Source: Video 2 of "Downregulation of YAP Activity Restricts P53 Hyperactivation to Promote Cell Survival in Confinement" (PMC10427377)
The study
The authors build PDMS microfluidic devices with narrow microchannels, keep single migrating human cells in them for long periods, and test how long-term confinement affects cell behaviour and survival.

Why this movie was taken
It is part of the basic description of the device. Human HT-1080 fibrosarcoma cells (label in frame) are filmed in a row of parallel microchannels, 200 µm long, lying between two larger channels that serve as cell and media reservoirs; cells are seeded in the lowermost one. In the photopatterned devices the surfaces carry an anti-adhesive PEG layer, and about 75% of each microchannel's length is coated with collagen I instead. The movie has no caption; the channel width in the frames suggests the 10 µm wide type (10 µm or 3 µm high, not stated which). Single greyscale view with no fluorescent marker indicated. Printed clock 00:00 to 18:00 (hr:min); 55 frames, so about 20 min apart if evenly spaced. Scale bar 50 µm.

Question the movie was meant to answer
Where are the cells in the microchannels over 18 h, and how do their position and shape change?

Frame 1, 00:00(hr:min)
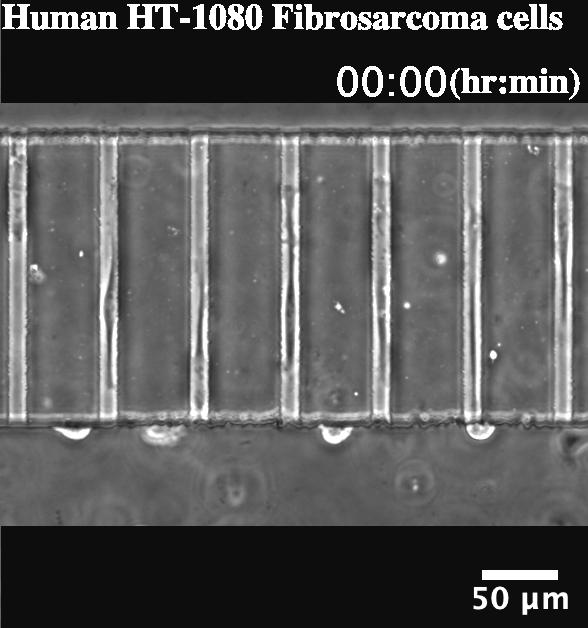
HT-1080 fibrosarcoma cells are mesenchymal-type tumour cells. On collagen I they normally grip through integrins, extend an actin-driven front and pull the rear along with actomyosin contraction. Here, walls about 10 µm apart limit them to one axis, so a cell can only advance, reverse or stay put. The anti-adhesive PEG gives integrins little to hold, while collagen covers about three quarters of each channel's length if this is a patterned device. A cell nearing an uncoated end should therefore lose traction and perhaps turn back. The movie tests whether the cells remain inside for 18 h, and in what shape.

At clock zero, cells have already entered most of the channels, so their entry was not filmed. Several are stretched into slender bodies with tapered ends, some lying along one wall, as in the second, fourth and sixth channels from the left. The leftmost channel holds a granular body near its far end, probably another cell. Outside, at the seeding-reservoir edge, a few cells are rounded and phase-bright, which fits poor attachment to PEG. One sits at the mouth of the sixth channel. A still frame cannot show which cells are moving, or in which direction.

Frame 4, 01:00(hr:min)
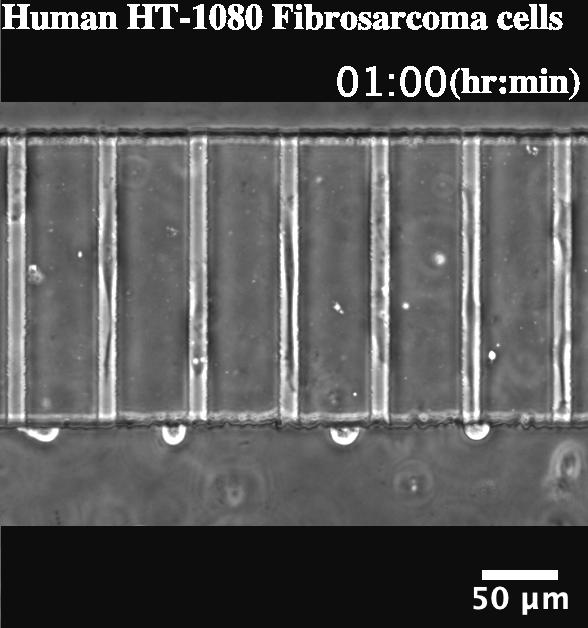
Two neighbouring cells carry their bodies toward the far reservoir while their rears lag. The third-channel cell's rear stays near the seeding end for about 40 min, then pulls roughly 25 µm clear by 01:00; its thin leading process, longest at 00:40, is by then shorter and broader. In the second channel the cell body slides about 30 µm the same way, while the thin rear, drawn out along a wall, shifts less than 10 µm. Both fit a grip-and-detach cycle, in which actomyosin contraction probably builds tension until the rear adhesions let go. The bright granules in the third cell's trailing part could be vacuoles or lipid droplets; alone, they do not show that the cell is dying.

The leftmost cell makes no steady progress: its inner end withdraws about 20 µm, extends over 30 µm, then withdraws again in successive frames. The sixth-channel cell pushes its leading tip perhaps 20 µm farther. So neighbours in similar channels are not moving in step.

In the reservoir, one flattened, irregular cell near the third channel's mouth has rounded up. Weak adhesion could explain this, though early mitosis is possible. The leftmost reservoir cell has shifted along the edge without entering a channel.

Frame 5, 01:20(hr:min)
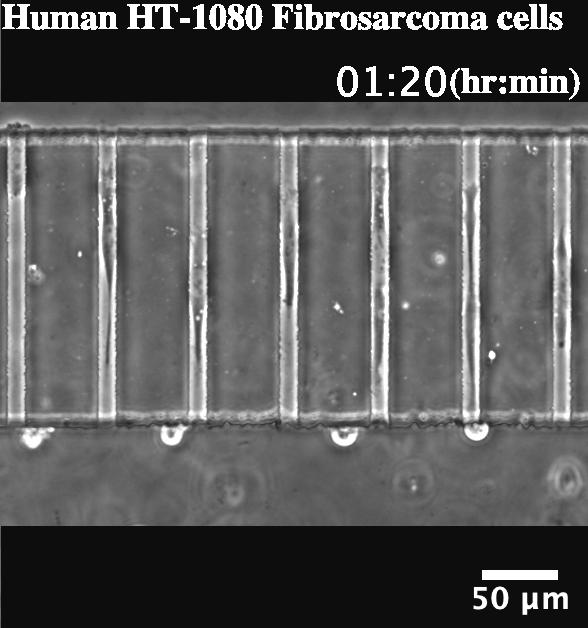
Contraction now dominates, with two channel cells shortening sharply. The fourth-channel cell has let go of its rear, which recoils about 60 µm toward the far end while its front barely shifts, leaving a body roughly 75 µm long with a blunt front and short tail. This repeats the lag and release seen in the third channel, probably as stored actomyosin tension breaks the rear adhesions. The seventh-channel cell draws in from both ends: its far edge falls back about 20 µm and its near end about 40 µm, so it shortens with little directed progress, perhaps because its front also lost grip.

The second cell instead completes an advance: its front now lies about 20-25 µm from the far exit and bright granules appear behind it, while the thin rear still trails. The third-channel cell keeps advancing too, its granules carried about 30 µm forward ahead of a thin tail. The leftmost cell withdraws its inner end another 15 µm as irregular material appears at the far exit, suggesting the front is reaching the other reservoir. The sixth-channel cell has stalled at its front. Reservoir cells stay rounded and outside.

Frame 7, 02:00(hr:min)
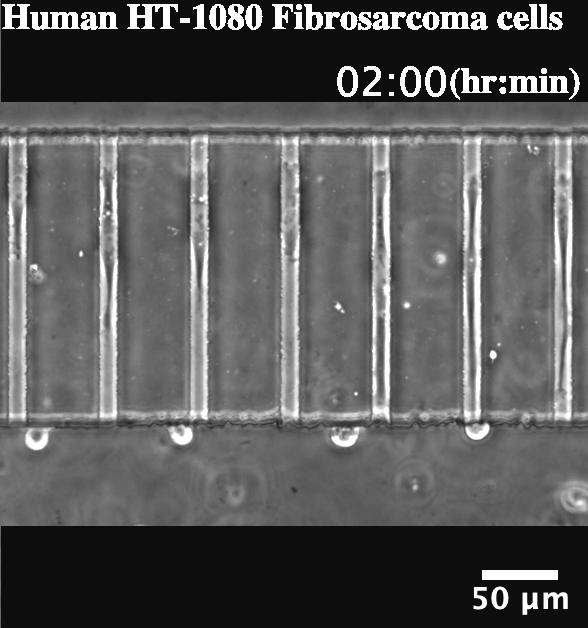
The leftmost cell reverses direction. It holds near the far exit until 01:40, then within 20 min sends its inner end about 40 µm back toward the seeding side as the material at the exit vanishes. That timing suggests the material was its protrusion being withdrawn, perhaps because the uncoated exit offered poor grip, and a new front formed at the former rear.

The third-channel cell migrates most steadily: its tail tip gains about 45 µm in 40 min, with granules following, so rear release keeps pace with forward movement. The fourth cell advances before 01:40, then stalls as a compact, channel-filling body with its tail absorbed. In the second channel the rear shortens about 20 µm without matching front advance.

The seventh cell's contraction was temporary: by 01:40 it has extended again toward both ends, unless the dark patch near its seeding end is a second cell. Neighbouring cells thus cycle independently. The leftmost reservoir cell loses its last process and rounds fully.

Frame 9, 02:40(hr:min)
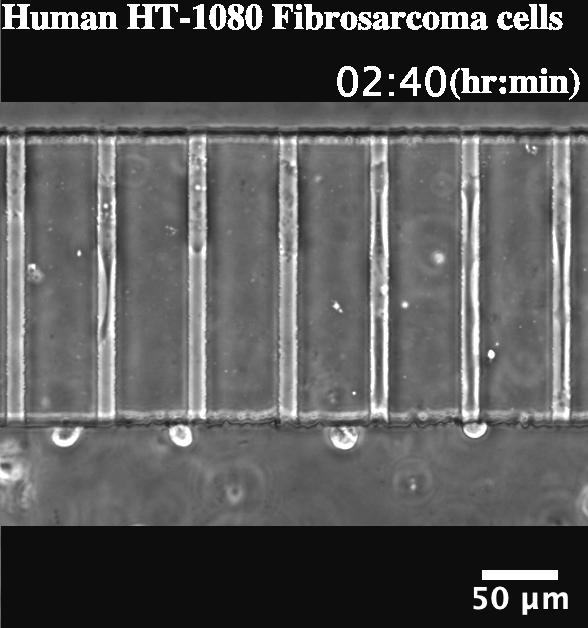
The leftmost cell is oscillating at the far exit rather than committing to the reversal in the last note. By 02:20 its inner end has pulled about 45 µm back toward the exit while irregular material reappears outside. By 02:40 that material is gone, and the inner end has re-extended about 15 µm toward the seeding side. This second cycle strengthens the view that the material is the cell's own protrusion, perhaps failing to hold on uncoated surface.

The third-channel cell still shifts forward. It keeps its tapered tail until 02:20, then absorbs it within 20 min into a blunt rear, while a granular front pushes about 13 µm farther, to within roughly 15 µm of the exit. Its bright granules move only about 8 µm, so the two ends are remodelled more than the middle. The second cell instead lengthens its thin seeding-side process by about 10 µm with its body nearly stationary, a possible early polarity change.

The fourth cell remains stalled. In the reservoir, the leftmost cell slides about 20 µm along the edge and broadens against it, so its rounding was not permanent; no cell enters a channel.

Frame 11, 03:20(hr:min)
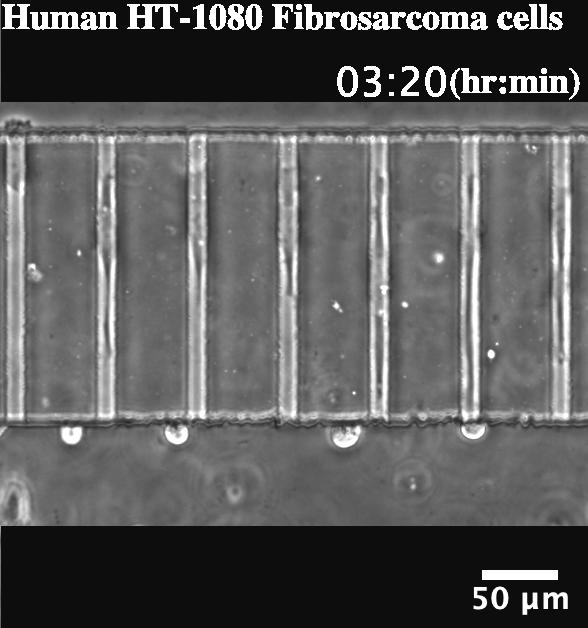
Several cells are now re-extending toward the seeding side, so a contracted rear in these channels is not fixed as a rear. The third-channel cell, blunt at 02:40, sends a thin process seedingward by 03:00, with granules also lying farther back at 03:20. The fourth cell ends its stall: over the same 20 min its seeding-side end gains about 25 µm and tapers, then holds. This probably reflects loss of front dominance, letting Rac-driven actin assembly restart at the former rear, though regained spreading without true reversal is possible. The second cell lengthens its process by about 10 µm more, supporting the earlier suggestion of a polarity change.

The leftmost cell instead repeats its exit attempt: its inner end withdraws about 17 µm as ruffled material spreads outside the far exit. The seventh channel's seeding end clears, suggesting rear retraction there. The leftmost reservoir cell rounds again, and no reservoir cell enters.

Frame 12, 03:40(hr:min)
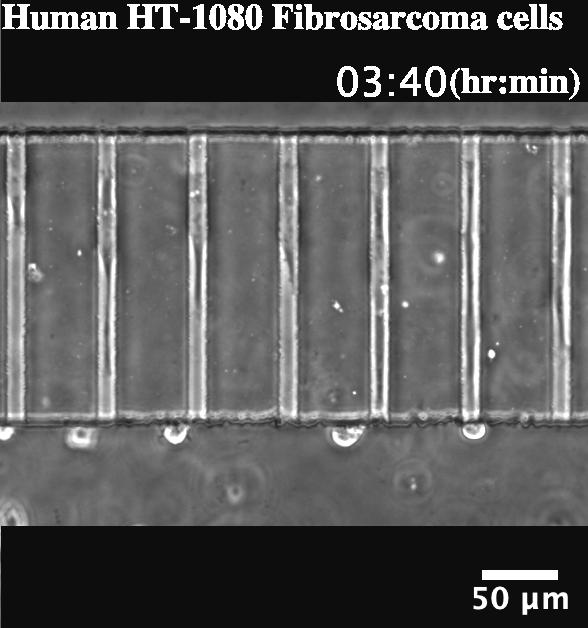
The leftmost cell again fails to leave its channel. The ruffled material outside the far exit has gone within 20 min, while the cell's inner end re-extends about 20 µm toward the seeding side as a taper. This third cycle suggests the two ends compete for dominance, with the exit protrusion repeatedly losing its grip, perhaps on uncoated surface.

The second cell lengthens its thin seeding-side process by another 10–15 µm, yet its granules and broad body stay put. The new end is thus exploring without pulling the body along, so polarity has not fully switched. The third cell keeps its seeding-side process, which looks thicker, with little further gain at the tip. The fourth cell's regrown taper thins and draws back slightly, favouring transient re-spreading over reversal.

In the reservoir, the cell between the first two channels spreads against the edge again and shifts about 7 µm toward the second channel, so it is still motile. A rounded cell also comes into view at the left; neither enters a channel.

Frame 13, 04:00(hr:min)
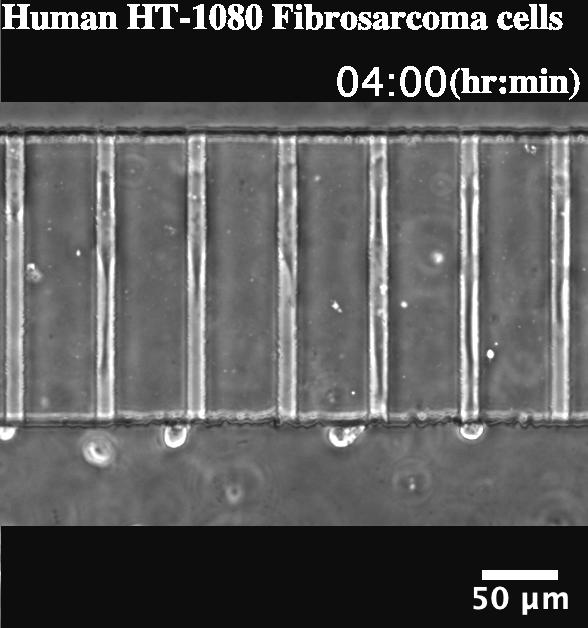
Cells that had been re-extending toward the seeding reservoir now mostly stall or withdraw, which favours exploratory protrusion over full reversal. The leftmost cell absorbs its new taper, leaving a blunt inner end, but no exit protrusion appears this time. The third-channel process shortens by perhaps 5–7 µm, the second's tip stops gaining, and the fourth's taper holds. Probably none of these ends has built adhesions strong enough to pull the body along.

The seventh cell's seeding-side end withdraws about 14 µm, again behaving as a rear. The fifth and sixth channels show redistribution instead: the fifth's contents thin over a long stretch on the far side, and a thicker region forms midway along the sixth. This could be cytoplasm or a nucleus moving within a stretched cell, though two cells end to end cannot be excluded.

In the reservoir, the cell between the first two channels appears to lose its hold, lying rounded about 15 µm off the edge. Weak attachment to PEG would explain this, but it could be the lower-left cell, now gone, having drifted in.

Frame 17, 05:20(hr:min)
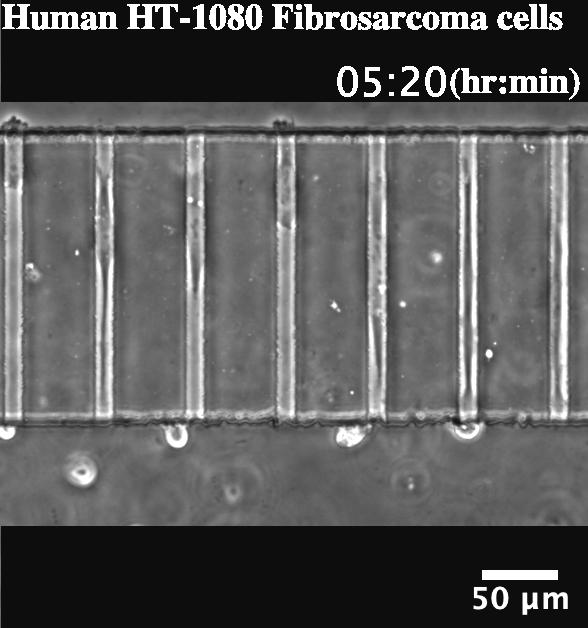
The fourth cell turns toward the far side. Its seeding-side taper lingers until 04:40, then withdraws about 40 µm over two frames into a blunt edge, and ruffled material appears at its far exit by 05:20. The renewed taper was therefore transient re-spreading. Actomyosin contraction probably pulls the rear in as the front probes the other reservoir.

The leftmost cell repeats its exit cycle, showing exit material and a shortened inner end at 04:20 and 05:20, with partial reversal between. Similar material at 01:20, 02:20 and 03:20 suggests a roughly hourly rhythm, perhaps protrusion failing on poorly adhesive surface.

The third cell loses its process by 04:20, regrows about 20 µm by 04:40, then holds most of it. The second cell's thin process creeps nearer the seeding mouth, its body still anchored. The fifth cell fills the far half and tapers seedingward, as if cytoplasm moved forward.

At the sixth channel's seeding end, thick cell material now fills about the first 20 µm, from 04:20 onward. The cell sitting at that mouth is probably reaching in, although the channel's resident pressing toward the mouth would look the same. The loose rounded reservoir cell drifts farther from the edge, supporting weak attachment.

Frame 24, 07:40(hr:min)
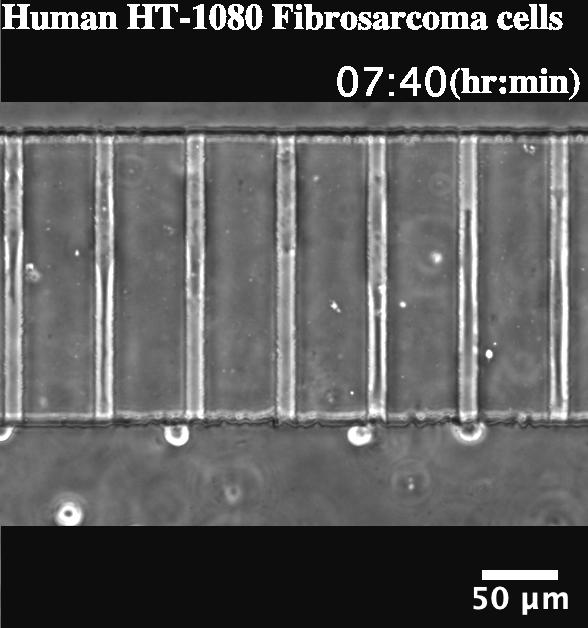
The leftmost cell gives up the far exit and migrates back along its channel. It probes the exit once more at 06:20, again with a shortened inner end, an hour after the last attempt. Exit material is then absent, its inner end extends about 75 µm beyond its 05:20 position by 07:40, with a long thin process from 07:00, and its thick part follows by roughly 25 µm. Polarity has probably passed to the seeding side, where collagen would give better grip. The fourth cell's exit material shrinks by 05:40 and is gone by 06:00; its inner end gains about 15 µm, mostly by 06:00, then holds.

The sixth channel's contents shift toward the seeding side. The thick material inside the mouth lengthens from about 20 to 55-60 µm by 07:20, while the slender far tip withdraws about 25 µm and regains perhaps 10 µm by 07:40. Either the mouth cell is entering, or the resident's own body is moving there; no border between them is visible.

The third cell's process extends, retracts and regrows, while the second stays anchored. In the reservoir, the loose cell drifts about 30 µm farther away, probably passively. The cell beside the fifth mouth alternates between irregular and round, so it remains active, but does not enter.

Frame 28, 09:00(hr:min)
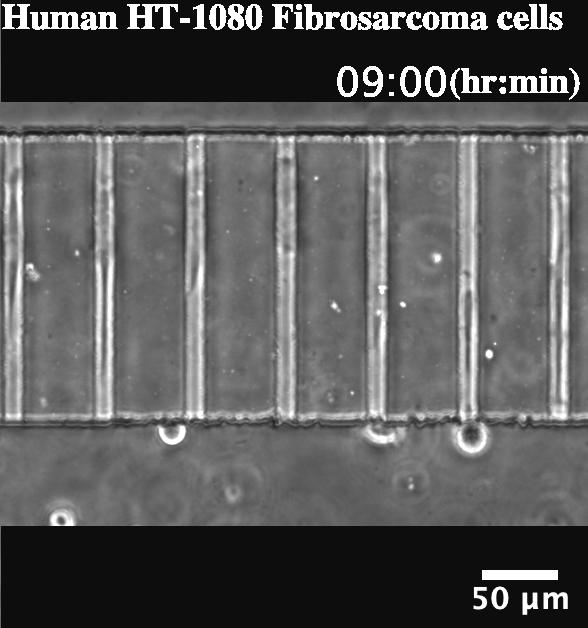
A cell rounds up at the sixth mouth as that channel empties. Thick material still fills the seeding end at 08:20, shrinks to about 20 µm by 08:40 and is gone by 09:00, when a full sphere about 16 µm across stands outside. Over the same 80 min the slender far tip retreats about 50 µm, leaving only a thin strand near the seeding half, beaded at 08:20-08:40 and smooth again by 09:00. The cell has probably drawn its contents out of the channel and rounded, through mitotic rounding or loss of grip. If strand and sphere belong to one cell, this explains why both shrink together; separate neighbours cannot be excluded without labels. No division is seen yet.

The leftmost cell completes its move away from the far exit: its thick part reaches mid-channel, about 50 µm from where it lay at 06:20, and its far edge pulls some 25-30 µm inside the channel. Rear release has thus kept up with the new seedingward front.

The fifth cell's long seedingward process draws in, clearing roughly 40 µm by the mouth. The third loses its process by 08:20, then regrows a taper along one wall by 09:00. The second and fourth hold their inner ends. One reservoir cell slides about 15 µm to the fifth mouth and flattens there without visibly entering.

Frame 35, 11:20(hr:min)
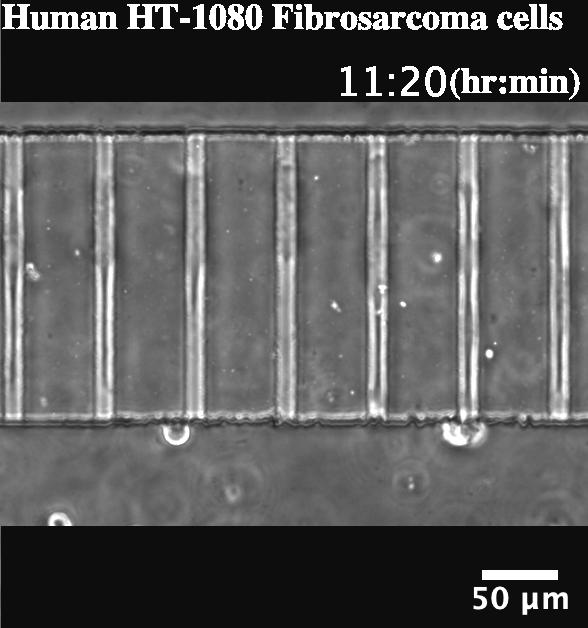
The rounded cell at the sixth mouth probably divides, and one daughter probably enters the channel. It stays a large sphere until 09:20; by 09:40 two touching bodies lie there, the more exposed about 11 µm across against 16 µm before. Rounding followed by a split fits mitosis, although chromosomes are not visible. HT-1080 cells often stay elongated through mitosis in 3D collagen, whereas cells on flat surfaces usually round up (PMC4872764), so dividing outside the channel would allow full rounding. By 10:00 one body is missing outside and thick material fills the first 30 µm inside; this block then moves about 50 µm inward by 11:00.

The slender far tip in the same channel re-extends about 60 µm by 10:00, and a second thick region forms near it by 10:20, so two cells may now lie end to end. Re-spreading along the strand left during rounding is a possible cause.

The fifth-mouth cell crawls to the sixth mouth, overlaps the cell there at 10:40-11:00, and is seen as a lobe by 11:20. The fourth cell makes another failed exit: at 10:00 its inner end has shortened about 30 µm with ruffles outside, both reversed by 10:40. The leftmost and fifth cells extend seedingward again, probably as protrusion recovers on collagen.

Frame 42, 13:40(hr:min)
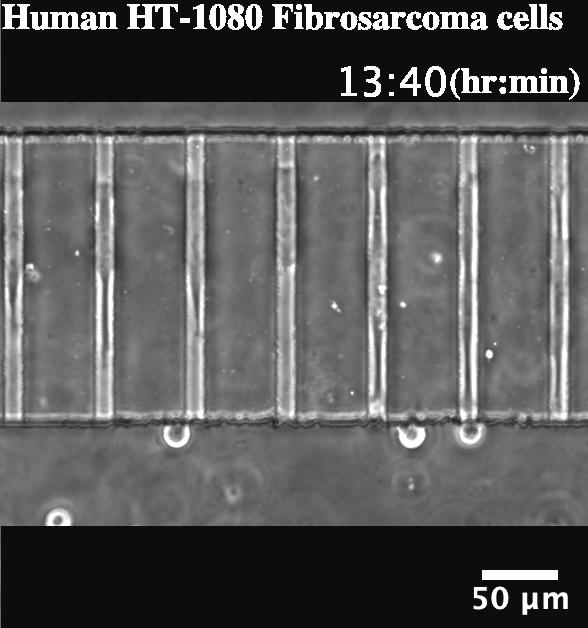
Contact at the sixth mouth ends as one cell crawls away. By 11:40 the overlapping pair resolves into two cells. Three bodies lay near this mouth at 09:40, so one remains unaccounted for, which supports a daughter's entry into the channel. Inside, thick regions in the far half and beyond mid-channel fit two cells end to end. Outside, one cell stays spherical; the other sends a process along the edge toward the fifth channel by 12:00, ends almost 40 µm from its neighbour, then rounds up at 13:20-13:40. This could be contact inhibition of locomotion, or simply a polarised crawl that fails on poorly adhesive PEG.

Other channel cells rearrange without leaving. The leftmost cell keeps its long seedingward process until about 12:40, then withdraws roughly 35 µm by 13:40, its far side filling out, with no exit material. The second cell's seeding-side process also shortens. The third's lengthens about 30 µm by 12:00-12:20, draws back by 13:00 and partly regrows by 13:40, another exploratory cycle. The fifth cell's thick part shifts seedingward, leaving slim processes either side, as if actomyosin moves its contents through a stretched, anchored cell; a bright granule pair there never moves and is probably debris. The fourth stays anchored.

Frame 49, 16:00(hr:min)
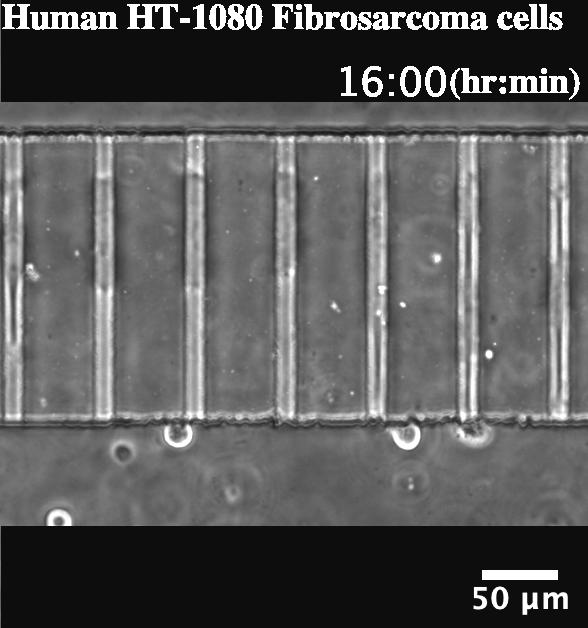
Contraction of seeding-side processes now dominates in neighbouring channels. The third cell absorbs its taper by 14:20. The second withdraws about 40 µm in steps, half of it by 14:00 and the rest mainly between 14:40 and 15:40. Both end blunt and channel-filling, like the still-anchored fourth. All three are now about 65-77 µm long, with far edges roughly 25 µm short of the exit. If the collagen is centred, its border would lie about there, so actomyosin probably shortens each cell against adhesions held at that edge.

The fifth cell also draws in its slim far process, its far edge falling back about 15 µm by 14:20 as that side thickens, while a slim seedingward process remains. The leftmost cell regrows its inner process by perhaps 20 µm; the sixth and seventh channels stay occupied along much of their length.

The sphere at the sixth mouth spreads at 14:20 and stays irregular, so it is alive and can still attach, but it does not visibly enter. Its neighbour remains round.

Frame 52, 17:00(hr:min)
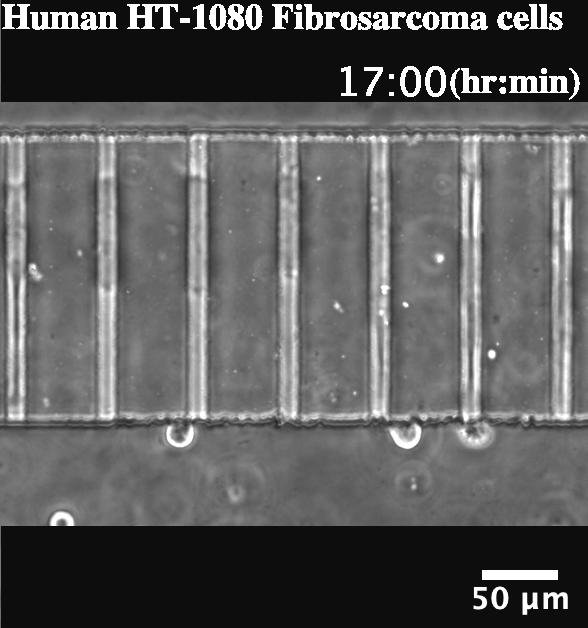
Cell contents shift inside stretched, anchored cells while the outer ends largely hold. In the sixth channel, thick material leaves the far side by 16:20 and lies about midway by 16:40, with slim extensions on either side; this is probably a nucleus and surrounding cytoplasm, though two cells may share this channel. The leftmost cell first extends its inner process about 35 µm seedingward by 16:40, nearly to the mouth, as its far flank thins. By 17:00 that flank has filled again and its central part has slipped back about 10 µm toward the far side. Unequal actomyosin pull between two adhesive ends would explain both. The seventh cell also redistributes, ending along one wall.

The second, third and fourth cells keep the same blunt outlines for the hour. Several far edges, now including the leftmost and sixth, lie roughly 25-30 µm from the exit, supporting a collagen border there; seedingward processes reach nearer the mouth, so any matching border limits anchorage more than probing.

In the reservoir, the sixth-mouth cell rounds again and its neighbour briefly forms a process by 16:20; neither enters.

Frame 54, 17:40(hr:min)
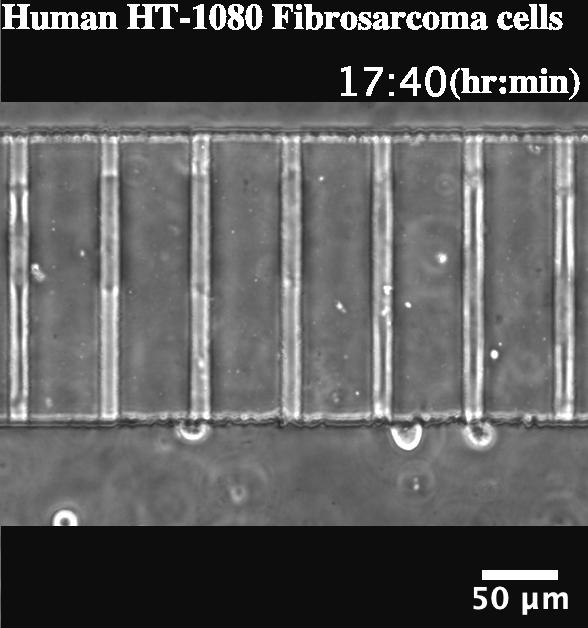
A reservoir cell is starting to enter the third channel. The rounded cell beside its seeding mouth shifts a few micrometres toward the opening and flattens against the edge, and thick granular material now fills about the first 55 µm inside, which was empty at 17:20. A cell can thus push a long front into a channel within 20 min, probably by actin-driven protrusion that grips collagen once past the mouth. At the same time that channel's resident loses its sharp far edge, and granular material reaches toward the exit, probably a new protrusion past the presumed collagen border; its inner end holds.

Elsewhere the stretched cells become two-ended, with the thick part, probably nucleus and surrounding cytoplasm, near mid-channel. In the leftmost cell the far flank thins again by 17:20, the filled part's far limit moving back about 30 µm while its seeding-side limit shifts much less. The seventh cell goes from lying along one wall to a mid-channel body with a slim extension on either side by 17:40. Opposing adhesions pulling about equally would explain this: the cells are contractile yet make no net progress. The second and fourth cells stay nearly unchanged.

